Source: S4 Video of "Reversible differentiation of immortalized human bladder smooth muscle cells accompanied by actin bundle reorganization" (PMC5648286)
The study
The authors made a line, hBS11, from primary human bladder smooth muscle cells by lentiviral expression of mutant CDK4, cyclin D1 and telomerase. They test how the cells behave in growth medium and in low-serum differentiation medium, including their shape, marker proteins, actin, calcium signalling and contraction.

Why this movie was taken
It is part of the functional tests of cells kept in differentiation medium (12 days). Living cells were loaded with the calcium-sensitive dye Fluo-4 AM (shown in grey, brighter when intracellular calcium rises) and given the cholinergic receptor agonist carbachol (1 mM). Single panel, epifluorescence, one image every 5 s for 5 min (60 frames). The sequence begins with the addition of carbachol. No clock or scale bar is printed in the frames, and the scale is not stated for this movie.

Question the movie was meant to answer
Does intracellular calcium change after carbachol is added, and if so, when, in which cells, and how is any change distributed within a cell and among its neighbours?

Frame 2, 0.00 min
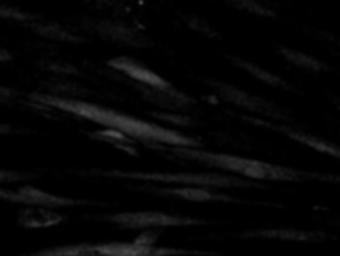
These are human bladder smooth muscle cells of the hBS11 line, kept 12 days in low-serum medium to push them toward the contractile state. They lie as long, tapering spindles, roughly parallel to one another, much as detrusor cells align in the bladder wall so that their shortening adds up. In bladder muscle, acetylcholine triggers voiding mainly through M3 muscarinic receptors: Gq activates phospholipase C, IP3 opens calcium channels on the sarcoplasmic reticulum, and calcium entry across the plasma membrane adds to the rise. Calcium-calmodulin then activates myosin light chain kinase. Carbachol, which resists cholinesterase, stands in for the nerve, so the test is whether these immortalized cells still have a working path from receptor to calcium.

At the moment of addition the cells are not uniformly quiet. Fluo-4 is dim in most, but the long central spindle, the spindle above it and a small cell tucked beside the central one already stand out. One frame cannot tell whether they hold raised calcium, have begun to respond, or simply carry more dye or thickness, because Fluo-4 is not ratiometric. In one spindle a slightly brighter oval is probably the nucleus, which the dye commonly enters. Each cell is therefore best judged against its own later course.

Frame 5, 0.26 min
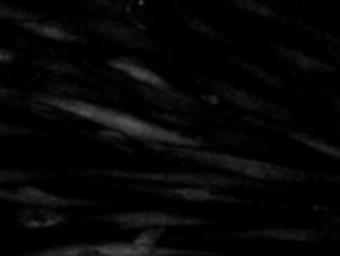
Calcium is starting to shift in individual cells, not across the whole sheet. One spindle at the upper left, barely above background at addition, more than doubles its Fluo-4 signal along its visible body with no resolvable wavefront, and a cell cut off by the left edge just below it nearly doubles too. The long central spindle gains about a fifth in its upper and middle parts while its lower end hardly changes, so its rise is not uniform. These could be the first muscarinic responses, with IP3 releasing stored calcium, but three cells cannot separate that from spontaneous activity. Most neighbours stay near their starting level, perhaps because carbachol is still mixing in or because their receptor number or store content differs.

Meanwhile the small cell beside the central spindle loses half its signal, and a thin spindle in the upper right group fades as well. Bleaching should dim all cells alike, so these cells are probably clearing calcium from an earlier transient through SERCA and plasma membrane pumps, though a small focus change could contribute to the thin one.

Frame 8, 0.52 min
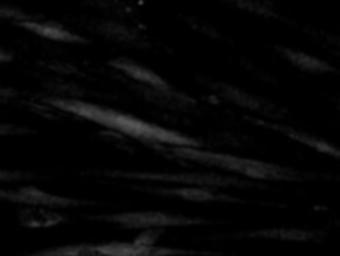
Calcium is still being handled cell by cell. The upper-left spindle, already rising, brightens by a further two fifths and keeps its gain, while a second spindle near the right edge of the upper group rises from a faint outline over about 15 s, mostly along its thicker middle. The two are far apart and the cells between them do not light up in sequence, so nothing here suggests a wave passed through gap junctions. Separate activation, each cell reaching its own IP3 threshold, is more likely, though spontaneous activity remains possible.

Within the central spindle the rise moves on: the upper end passes its peak near 0.34 min and starts to fall, while the lower half, flat until 0.26 min, gains about a fifth. Release therefore seems to travel slowly down the cell, taking some 10–15 s, as IP3-driven release can when each stretch of sarcoplasmic reticulum recruits the next; two overlapping cells could look similar.

The spindle above the central one fades throughout its body after about 0.34 min, the cell at the left edge falls back, and the small cell keeps dimming, probably as pumps outpace release. Most lower cells change little or dim slightly. There is still no sheet-wide response to carbachol after half a minute.

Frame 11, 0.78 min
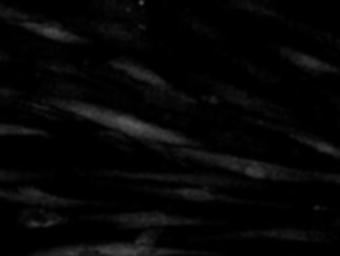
Calcium is now rising in two more cells over nearly the same 15 s. A spindle entering from the left edge, nearly dark at 0.52 min, brightens until its tapered tip stands out. It rises along its whole visible length, although most of the cell lies outside the field, so a wave starting out there cannot be excluded.

In the spindle just beyond the central one, the oval I took for its nucleus gains about half and becomes distinctly brighter than the surrounding cytoplasm, which rises less. Calcium can diffuse into the nucleus through its pores, and Fluo-4 often glows more strongly there, so this probably reports a modest rise throughout the cell rather than a separate nuclear signal. The upper right responder adds a little more and the spindle at the right edge brightens slightly as well. The two new risers lie at opposite sides of the field, so a shared exposure to carbachol explains their closeness in time more easily than coupling does, but chance and spontaneous activity still fit.

The central spindle slips from its peak, fading most at its two ends while its middle stays bright, and the cell at the left edge that rose first returns to a faint outline, probably as pumps outpace release.

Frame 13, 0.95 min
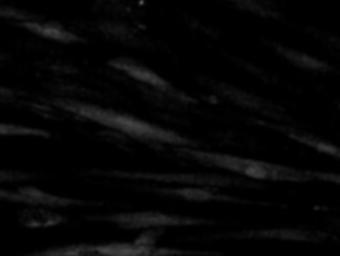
Calcium removal now outweighs release in several cells, and no new cell clearly switches on. The upper spindle near the right edge that rose by 0.52 min fades along its body over about 10 s. Its signal was a transient lasting tens of seconds, probably ended by SERCA and plasma membrane pumps as IP3-driven release waned. The long central spindle loses signal over its whole body, and the upper-left responder slips a little from its peak.

Other cells do not follow: the left-edge spindle stays elevated, as does the cell with the bright nuclear oval, while the spindle above the central one has stopped fading and regains about a fifth. Bleaching alone cannot spare or raise these cells, although a slight focus change could exaggerate the differences. Neighbours therefore still run on separate schedules. The activity so far does sit mostly in the first minute, when several cells of the upper field each reach a peak. Delays of tens of seconds that differ between cells are known from mouse detrusor slices given carbachol (PMC7021722), but a muscarinic cause remains unproven here because there is no recording before addition.

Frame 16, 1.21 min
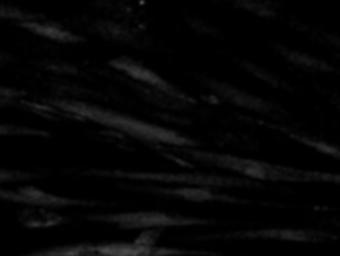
Two of the cells that rose around 0.78 min are now clearing their calcium. The left-edge spindle, still raised at 0.95 min, falls steadily until its tip is faint, so its transient lasted roughly half a minute, much like that of the upper right responder, which also keeps fading. In the cell with the bright nuclear oval, nucleus and cytoplasm dim together, which supports a shared calcium pool rather than a separate nuclear signal. SERCA and plasma membrane pumps are probably outpacing release as IP3 falls or stores run down.

The central spindle no longer behaves as one unit. Its middle loses a further third, its upper end has settled at a floor, and its lower end has turned and begins to regain signal from about 1.12 min. Release is therefore probably restarting at one end while the pumps still dominate the middle.

A thin process beneath the central spindle's lower end emerges at about 1.12 min and brightens by 1.21 min, possibly a late rise in a slender cell. Fine strands at the central spindle's other end sharpen as well, so a small focus shift could contribute. Most lower cells hold steady or gain slightly, arguing against general bleaching. No wave crosses between neighbours.

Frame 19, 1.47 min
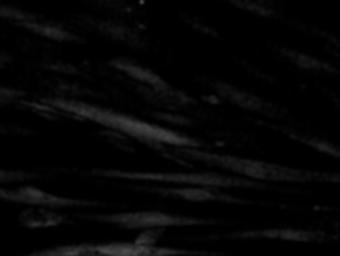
The long central spindle is raising its calcium again, and the rise climbs the cell from its lower end. The lower end regains first, reaching half of its rise by about 1.29 min, the middle brightens from about 1.38 min, and the upper end only begins by 1.47 min. The first rise went the other way, from the upper end down, so release does not have one fixed starting site. The sarcoplasmic reticulum may have refilled through SERCA and store-operated entry, with IP3 receptors then opening wherever the store recovered first. Two rises do not establish an oscillation, and spontaneous cycling would look similar.

The long thin cell below is starting its own response, gaining about two fifths along its length. Three other lower cells have drifted up by a tenth to a third since about 0.95 min. These slow gains are too small and gradual to show spread from the central spindle.

Elsewhere removal dominates: the left-edge spindle is nearly back to background, and the upper-left responder, the spindle above the central one and the cell with the nuclear oval all dim. The thin process that emerged at 1.12 min fades too, so its rise was brief or partly focal. These opposing changes argue against a uniform focus or lamp drift.

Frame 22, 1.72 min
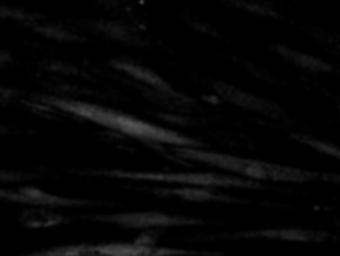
The central spindle's second rise reaches the rest of the cell. Its middle and upper end each gain about a third while the lower end, where the rise began, already dims slightly. Successive peaks at the lower end near 1.55 min and farther up by 1.7–1.8 min fit release moving along the sarcoplasmic reticulum, with pumps clearing the first part while the last is still filling. At some 15–20 s per cell this is slow; agonist-evoked waves in cultured vascular muscle can also be slow (PMC3567057), though no scale is given here.

The long thin cell below reaches about twice its level of 1.12 min, rising along its whole length together. Several other lower cells stand at the top of a smaller, shared swell, while the one just beneath the long thin cell does not change. The lower group is therefore not silent, only slower and weaker than the upper cells.

The cell just beyond the central spindle also rises again: its nuclear oval stands out from about 1.64 min, and the cytoplasm toward the central spindle gains by about half. Because this part overlaps the central spindle's end, coupling is conceivable, but the two signals also blur into each other and no front crosses. The upper-left responder keeps fading.

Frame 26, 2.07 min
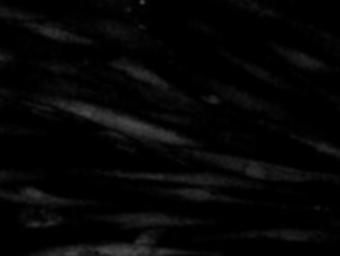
Calcium rises again in the upper-left responder, which had been clearing it for about a minute. It doubles between 1.72 and 2.07 min along its visible body, and its tapered end stands out again. It repeats about a minute and a half after its first peak, against roughly one minute in the central spindle and the cell with the nuclear oval. Such unequal intervals suggest that each cell refills and releases its sarcoplasmic reticulum at its own pace, whether driven by carbachol or spontaneous.

It is not alone. The cell cut off by the left edge just below it, which had been among the first to rise, brightens again over the same interval, and the upper right responder climbs slowly. A thin spindle in the upper right group also emerges along its length by about 1.98 min. These cells are spread across the upper field with no front between them, so the loose agreement in time more likely reflects similar recovery times than passage of a signal.

The central spindle loses its mid-body peak and becomes more even, probably as pumps begin to end its second transient. The long thin cell below has started to fall from its maximum, and the other lower cells ease back from their small swell.

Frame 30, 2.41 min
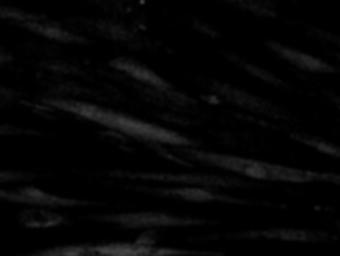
Calcium is falling in several cells while others hold or gain, so the sheet still shows no common response almost two and a half minutes after carbachol. The long thin cell below the central spindle changes most, fading to less than half of its peak along its whole length, probably as SERCA and plasma membrane pumps remove calcium faster than it is released. The central spindle declines too, most at its upper end, which loses about a quarter, and only slightly toward its lower end. Its second elevation has outlasted the roughly half-minute transients elsewhere; continuing entry or renewed release could sustain it.

The overlapping cell with the nuclear oval brightens modestly by 2.41 min in both nucleus and cytoplasm, consistent with one shared calcium pool. No front reaches it from the central spindle. The upper right responder is at the broad top of its second rise, slower than its first.

The upper-left responder dims again after peaking near 2.16 min. Its second transient rose only about half as far as its first, as might be expected if the store had not fully refilled or less IP3 remained. The thin process beneath the central spindle's lower end sharpens as other fine edges change, suggesting that its reappearances are largely focal.

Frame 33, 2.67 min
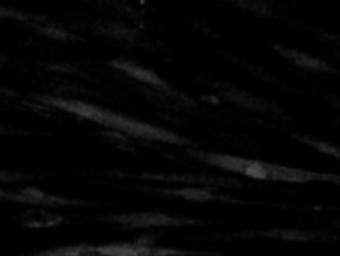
The cell with the nuclear oval is now raising its calcium most clearly, building on the small gain at 2.41 min. Over about 15 s its nucleus gains some 60% and the cytoplasm on both sides about a quarter to two fifths. That joint rise fits calcium entering the nucleus from the cytosol, although Fluo-4's stronger nuclear signal probably exaggerates the difference. A slow climb without a visible front suggests that release, perhaps helped by entry, is outpacing the pumps.

The central spindle divides into two. Its middle and lower half clear calcium steeply, ending their second elevation, while its upper end turns upward again and gains about a fifth. Local release restarting at that end, while removal dominates the rest, would explain this; two overlapping cells would too. Opposite changes within one spindle and between neighbours argue against lamp or focus drift as the main cause. Calcium passing from the dimming end into the rising cell is possible, but nothing is seen crossing.

The small cell beside the central spindle, quiet since its early fade, begins to brighten. The thin upper-right spindle that emerged near 1.98 min fades almost completely, and the upper-left responder dims further. Most lower cells change little, so activity remains cell by cell.

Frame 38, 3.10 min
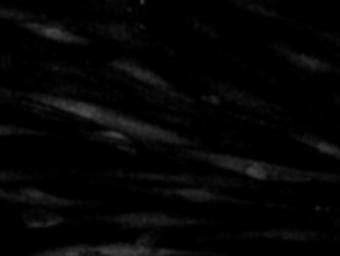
The small cell beside the central spindle, bright at addition and quiet since, fires a second full transient. Its signal nearly triples from 2.67 min to a peak near 3.02 min, about as bright as it began, and is falling by 3.10 min. A complete rise in a cell that had sat dim for two minutes shows that its store refilled and can release again, and makes it likely that its early fade was the end of an earlier transient.

Calcium also rises again in the upper-left responder, more convincingly than near 2.07 min. It changes little until about 2.84 min, then brightens progressively along its body, most strongly in the thick middle, which probably holds the nucleus. The right-edge spindle gains about two fifths, and the left-edge spindle re-emerges modestly. The central spindle's upper end goes on rising, by about a third, while its middle and lower half gain only slightly, so this third rise stays largely confined to one end.

The cell with the nuclear oval holds until about 2.93 min, then clears calcium from nucleus and cytoplasm together. Several upper cells are thus active within the same half minute, yet they start at different times and no front links them. Most lower cells barely change.

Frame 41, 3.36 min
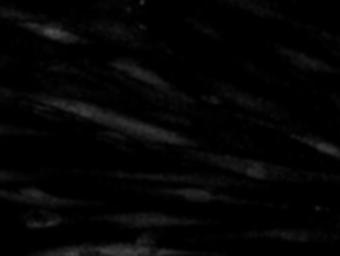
Calcium removal dominates this interval, and the clearest case is the small cell beside the central spindle. It fades stepwise from 3.10 min and is barely visible by 3.36 min, completing a rise and fall of roughly half a minute, like the earlier transients. The central spindle alongside dims far less, which strengthens the case for a real calcium transient, probably ended by SERCA and plasma membrane pumps.

The overlapping cell keeps clearing calcium from nucleus and cytoplasm together, again fitting one shared pool. The left-edge spindle also sinks back, so its re-emergence was brief. In the central spindle the upper part loses about a quarter while the lower end gains slightly, leaving the cell more even; the third rise reached that end late and weakly.

The upper-left responder instead stays elevated, its thick middle bright while its tapered end dims slightly. Release or entry may still be balancing removal, or the probable nucleus may simply hold its signal longer. The right-edge spindle completes its rise near 3.2 min, some 60% above its level at 2.67 min, and holds. Most lower cells hold steady, so general bleaching is unlikely to explain the losses, and no common response has appeared.

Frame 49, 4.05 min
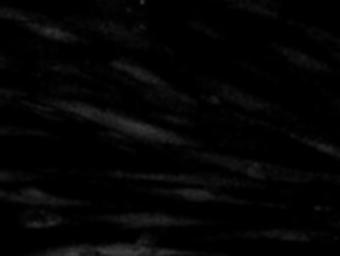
The upper-left responder is ending its latest calcium rise. It falls from about 3.45 min to half its peak by 3.71 min, with its thick middle losing most, then levels off with a slight rebound. At half height this elevation lasted about half a minute, and the middle's fall weakens my idea that the probable nucleus keeps its signal much longer. SERCA and plasma membrane pumps are probably overtaking release as IP3 wanes or stores run down.

The right-edge spindle comes down from its own recent rise more slowly, its thick part losing its excess by about 3.8 min. Different clearance rates could reflect differences in pump activity or continuing calcium entry. The central spindle loses signal at both ends, most toward the upper left, while its middle holds; local differences in release and removal could explain this, though slight defocus of the thin end could too. The cell with the nuclear oval falls to its lowest level so far.

Most lower cells change little, which argues against bleaching as the main cause. The small cell beside the central spindle flickers up weakly near 3.5 min, but no cell clearly switches on. Four minutes after carbachol there is still no shared response, and the upper field as a whole is quieter.

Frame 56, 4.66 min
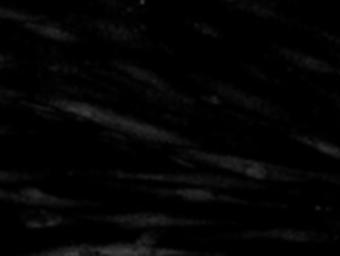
The cell with the nuclear oval is raising its calcium again, after clearing it from about 2.93 min. It gains clearly by 4.22 min and levels off from about 4.40 min, in the nucleus and in the cytoplasm facing the central spindle; the cytoplasm on its far side hardly follows, unlike in its strong rise before 3 min. Earlier gains came near 0.78, 1.7 and 2.5 min, so its store can evidently refill and release repeatedly, but at irregular intervals and with varying reach. Carbachol-driven IP3 cycling or spontaneous activity would both fit.

The spindle above the central one does the opposite, dimming along its body between 4.05 and 4.40 min and staying low, probably as pumps outpace release.

The central spindle loses about a quarter of its signal in its middle and lower half, but its upper end turns up just before 4.66 min, gaining about a third within 5 s. The brighter upper part is therefore partly a new local rise and not only what is left after clearance. It is in the same end that rose alone before 3.10 min. No front crosses to the neighbouring cell, so coupling remains unsupported. Most lower cells barely change.

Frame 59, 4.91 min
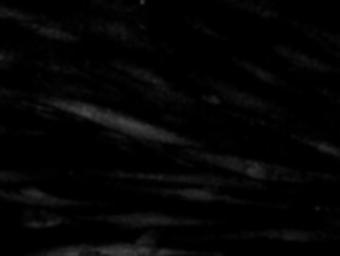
The long central spindle is raising its calcium again, and this time the rise can be followed along the cell. The upper end, already turning up at 4.66 min, peaks near 4.83 min; the middle and lower half brighten from about 4.83 min and gain more than half by 4.91 min. The progression runs from the upper end down, as in the first rise and opposite to the second. It fits a sarcoplasmic reticulum that refills through SERCA and calcium entry and then releases through IP3 receptors, with each stretch helping to recruit the next. Two overlapping cells firing in turn remain an alternative.

A thin spindle in the upper right group also emerges along its length by 4.91 min, apparently the one that rose near 1.98 min. The cell cut off by the left edge below the upper-left responder brightens as well, its third rise. A small neighbour of the thin spindle nearer the top edge instead fades, so a lamp change cannot explain the pattern, though small focus shifts may contribute. Most lower cells hold steady.

Near five minutes, activity remains asynchronous, with no visible spread between neighbours. Without a recording before carbachol, these cells show working calcium release and clearance, but not that muscarinic receptors drive it.

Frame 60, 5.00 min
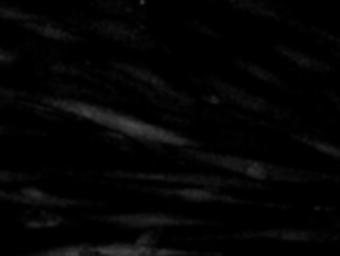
The central spindle's rise is still moving down the cell in these last 5 s. Its middle gains slightly and its lower end gains about a quarter, while the upper end, which led, already loses about a sixth. Release has therefore reached the far end as SERCA and plasma membrane pumps begin to clear the first part, so the cell is not at a steady balance. Crossing the whole cell takes roughly 10–15 s, slow enough for 5 s sampling to follow.

The thin spindle in the upper right group softens slightly, the cell at the left edge keeps its new gain, and the cell with the nuclear oval and most lower cells hold steady, within frame-to-frame flicker.

The movie ends with the central spindle still elevated and no shared response. Faster spread within a cell or to a neighbour could be missed at this sampling, so the unsynchronized timing of neighbours remains the better evidence against strong coupling. The smallest rises in the dimmest cells remain uncertain, because the background sits at black and small signals there are exaggerated.

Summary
In bladder muscle, acetylcholine acts mainly through M3 receptors: Gq and phospholipase C make IP3, the sarcoplasmic reticulum releases calcium, and calcium entry adds to it. Pumps then restore the resting level. Here Fluo-4 shows individual hBS11 cells raising and clearing calcium, often repeatedly, after carbachol. At 0.00 min the central spindle, the one above it and the small cell beside it were already bright. Seven cells of the upper field peaked between 0.26 and 0.95 min, then went their own ways. The upper-left cell peaked near 0.65, 2.16 and 3.28 min. The small cell faded early and fired again at 3.02 min. The cell with the nuclear oval brightened repeatedly, most near 2.84 min. The central spindle rose from its upper end down, then from its lower end up near 1.3–1.8 min, then mainly at its upper end near 3.1 min, and again downward from 4.66 min. The long thin lower cell doubled near 1.8 min. Repeated rises probably reflect stores refilling and releasing, though calcium entry could contribute.

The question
The movie answers partly. Calcium changes after carbachol in most upper cells and, more weakly, in several lower ones. First rises fall mostly within the first minute; repeats come at unequal intervals. The clearest evidence is the upper-left and left-edge cells at 0.95 min against 0.00 min, and the small cell at 3.02 min against 2.41 min. Rises usually involve the whole visible cell, strongest in its thick middle or nucleus, where thickness and dye behaviour also matter; in the central spindle they travel along the cell over 10–20 s. No spread between neighbours is resolved, though 5 s sampling could miss fast waves. Several lower cells share a slow, small swell near 1.4–1.8 min. The first-minute cluster fits a response to carbachol, but nothing was recorded before addition and no vehicle control is shown. In mouse detrusor slices, 38% of cells oscillated spontaneously and were unaffected by carbachol (PMC7021722), so cause cannot be settled here.

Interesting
1. Calcium release in the central spindle starts at different ends on different occasions. The first and last rises run down the cell, the second runs up it, and the one near 3.1 min stays mostly in the upper part. The store may recover unevenly, or two overlapping cells may lie end to end. Fairly sure of the timing, unsure of the cause. Test with faster confocal imaging, a membrane label, and IP3-receptor or SERCA block.

2. Upper cells give strong repeated transients; lower cells show one slow, weak swell or nothing. Cells may differ in receptors, stores or differentiation, or in dye loading; cultured pig detrusor cells lose M3 receptor expression (PMC3842897). Fairly sure of the difference, less sure that the small lower swell is free of focus effects. Test with atropine and vehicle, ratiometric dye, a final ionophore calibration, and staining the same cells for M3 receptor and smooth muscle myosin.

3. No cell visibly shortens, even during the clearest rises. Calcium may stay below the contractile threshold, or firm adhesion may convert contraction into tension without shortening. Fairly sure for large shortening, unsure for small. Test with traction-force microscopy on soft gels alongside calcium imaging, and with phospho-myosin light chain staining.

